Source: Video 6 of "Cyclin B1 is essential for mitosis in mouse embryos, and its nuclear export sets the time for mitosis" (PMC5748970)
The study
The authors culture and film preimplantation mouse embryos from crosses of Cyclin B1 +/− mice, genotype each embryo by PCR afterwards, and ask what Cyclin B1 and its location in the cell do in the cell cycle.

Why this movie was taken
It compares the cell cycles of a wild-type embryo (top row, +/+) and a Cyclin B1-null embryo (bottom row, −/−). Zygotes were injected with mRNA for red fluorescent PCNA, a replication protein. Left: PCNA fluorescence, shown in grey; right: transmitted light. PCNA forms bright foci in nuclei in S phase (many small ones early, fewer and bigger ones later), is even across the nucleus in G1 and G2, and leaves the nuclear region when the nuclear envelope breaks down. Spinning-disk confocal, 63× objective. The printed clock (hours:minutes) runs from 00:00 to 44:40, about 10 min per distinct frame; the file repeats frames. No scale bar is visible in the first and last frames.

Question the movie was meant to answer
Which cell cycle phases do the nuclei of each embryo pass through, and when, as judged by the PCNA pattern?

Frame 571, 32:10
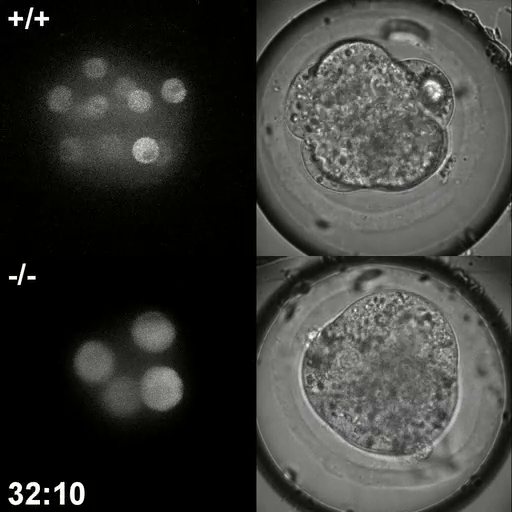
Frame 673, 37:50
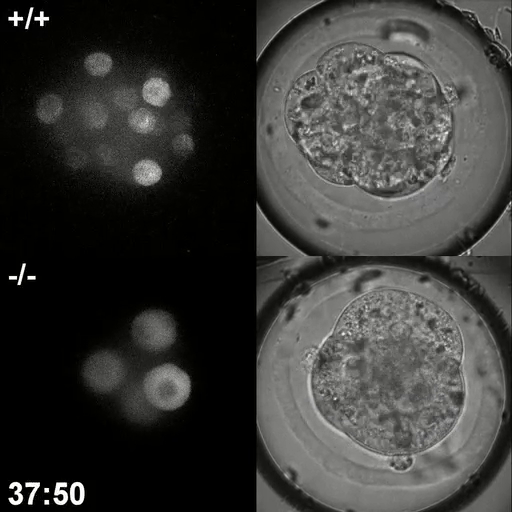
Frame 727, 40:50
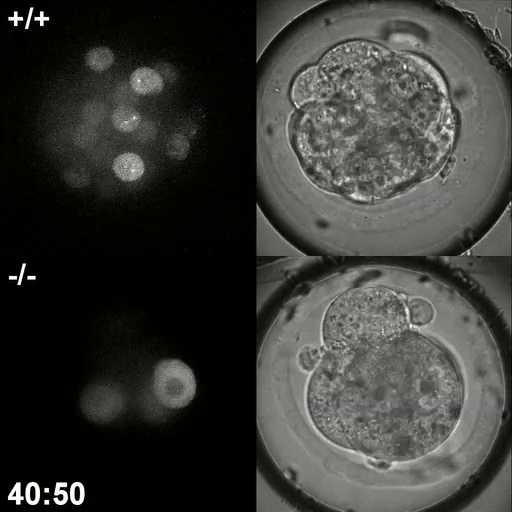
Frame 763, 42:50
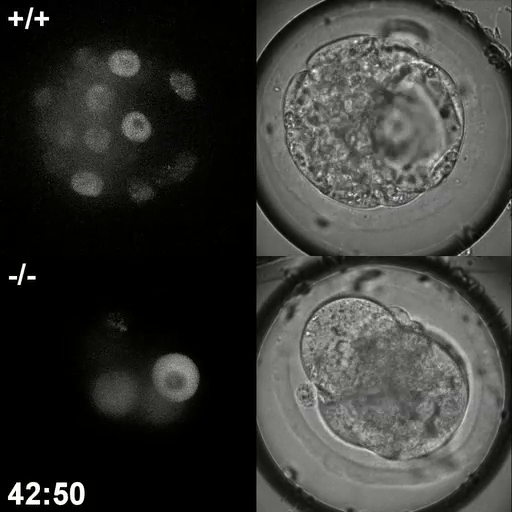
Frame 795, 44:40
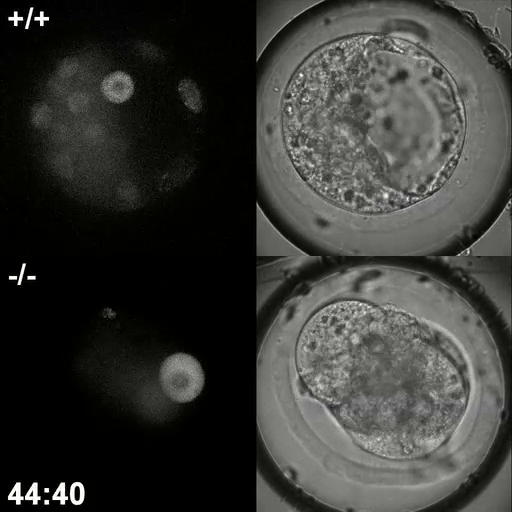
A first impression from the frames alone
Late nuclear loss in the null is uncoupled from rounding and leaves unusually little cytoplasmic PCNA. Seen: the nucleus is intact at 39:20 and gone at 39:30. The cell stays flattened until 40:40, then within ten minutes pulls away with a separate rounded body, and does not divide. The haze after release is very faint and nearly gone by 42:00, although the nucleus was large relative to this small cell; the two-cell null mitosis at 01:30 clearly brightened the cytoplasm. Wild-type breakdown came with rounding. Inference: either a slow, weak mitosis in which Cdk1 crosses the breakdown threshold well before the rounding threshold, or rupture and death with PCNA leakage or degradation. Faint PCNA favours the second a little, though depth and bleaching matter.

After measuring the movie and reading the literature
One "arrested" null cell later loses its nucleus
In one mouse embryo without Cyclin B1, filmed as an example of arrest before division, one of four cells lost its nucleus about a day after DNA copying ended, rounded up and spread again without splitting in two; a failed late division is slightly more likely than cell death, but the film cannot decide.

Cyclin B1-null mouse embryos are reported to divide twice and then stop in G2 at the four-cell stage. In this movie, 1 of 4 null cells later loses its nucleus. There is no DNA, spindle, kinase or death marker, so the cause is untested.

The loss itself is real. The PCNA disc is intact at 39:20 and its core falls from 76 to 26 and then 17 grey levels over the next two time points while haze rises in that cell. It is not a repeated frame.

The first reading's order of events does not hold. The cell was not flat until 40:40: by eye, notches set it off as a dome from about 36:30-37:00, before nuclear loss. What remains is an 80-minute lag to abrupt separation, in one cell. Automatic outlines failed, so this is not quantified.

Whether too little PCNA is left is undecided. Against the whole panel, 0.56-0.73 of the nuclear signal goes missing, compared with 0.14-0.46 in this embryo's two earlier mitoses, as the first reader suspected. But haze next to the nucleus rises 0.05-0.11 of nuclear grey, compared with 0.03-0.05 earlier, and dimming and clipping the early frames makes them lose 0.22-0.79 as well. Haze is still present at 42:10; after that two regions disagree.

From 42:20 the cell re-spreads without an equal division, and granules of unknown nature brighten and then shrink inside its outline. At 44:30-44:40 a second null nucleus fades as the film ends, which could be defocus.

I lean to a late, weak mitotic attempt that failed (about 0.5) over degeneration (about 0.35). Re-spreading and a smooth outline favour the first; missing PCNA, shed bodies and shrinking granules favour the second.

It does not repeat: in Video 2 all 4 null nuclei persist to 40:10 though at least one condenses and relaxes, and Video 1 shows no pull-away in sampled frames.

The source paper shows the loss without describing it: Fig. 2B follows this nucleus to 39:20, and the 41:30 panel lacks it. Its text says that in H2B movies the envelope never broke down, and Fig. 1 allows rare extra divisions. The nearest work is human cells without B-type cyclins, which break down the envelope and fail division (PMC7265243), or round up and flatten with it intact (PMC11980681). What is left is one embryonic cell, a caution that the showcase arrest did not hold a stable nucleus in every cell to the end.

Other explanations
(1) Degeneration or death, with rupture and PCNA leakage or degradation, or death after failed mitosis: about 0.35. For: larger missing signal, shed bodies, shrinking granules, late time. Against: haze still present at 42:10, smooth outline, re-spreading; clipping can explain the missing signal.
(2) Nucleus leaving the focal plane: about 0.05 for the upper cell (haze rises in the same interval, 2.7 -> 8.0); open for the left nucleus at 44:40, about 0.4.
(3) Highly unequal cytokinesis with the rounded body as a tiny daughter: about 0.1. Fragment-sized, no nucleus visible.
(4) Granules: micronuclei regaining PCNA, dying chromatin, or polar-body/debris fluorescence. Polar-body material is weakly fluorescent earlier (02:20-03:30). Unresolved.
(5) Driver, if mitotic: residual Cyclin B1, Cyclin A2 or B2. Untested. B1/B2 double nulls also arrest mostly at four cells, and about 18% reach six (Fig. S3), so B2 is not obviously needed for an occasional extra attempt.
(6) Phototoxicity: untested; the wild type beside it formed a blastocyst.

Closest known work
PMC5748970 (source; passages, Figs. 1, 2, S3 opened): same embryo; nucleus visibly missing in Fig. 2B, not described. Occasional extra divisions and partial condensations are reported.
PMC7265243 (opened, passages): nearest for the mitotic reading. RPE1 cells without cyclin B1 and B2 break down the envelope, progress slowly and all fail division; some exit without breakdown. Differs: acute depletion of both, human cell line, no day-long G2 arrest.
PMC11980681 (opened, passages): human cells without B1 and B2 round for over 160 min with the envelope intact, then flatten. Same long rounding and re-flattening; differs in that the nucleus is lost here and only B1 is deleted.
PMC9106588 (abstract only): CDK1-cyclin B1 promotes rounding through kindlin loss in adherent cells.
Left as new: one embryonic null cell, about a day into G2, loses its nucleus untreated and re-spreads; cause unproved.

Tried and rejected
Repeated frames as cause: rejected. First panel totals included the moving clock or a tight crop; redone without it in a check, with a dimming-and-clipping control, and undecided. Automatic outlines by local variance and by dynamic programming failed on the upper cell. Haze falling as granules appear: small ROI yes (7.0 -> 3.3), larger disc no (5.2 -> 6.9); dropped. Automatic null-nucleus count in Video 2 merged nuclei; replaced by eye. My first draft said the haze was plainly not unusual and put death at 0.25; the PCNA budget went against this and both were changed.

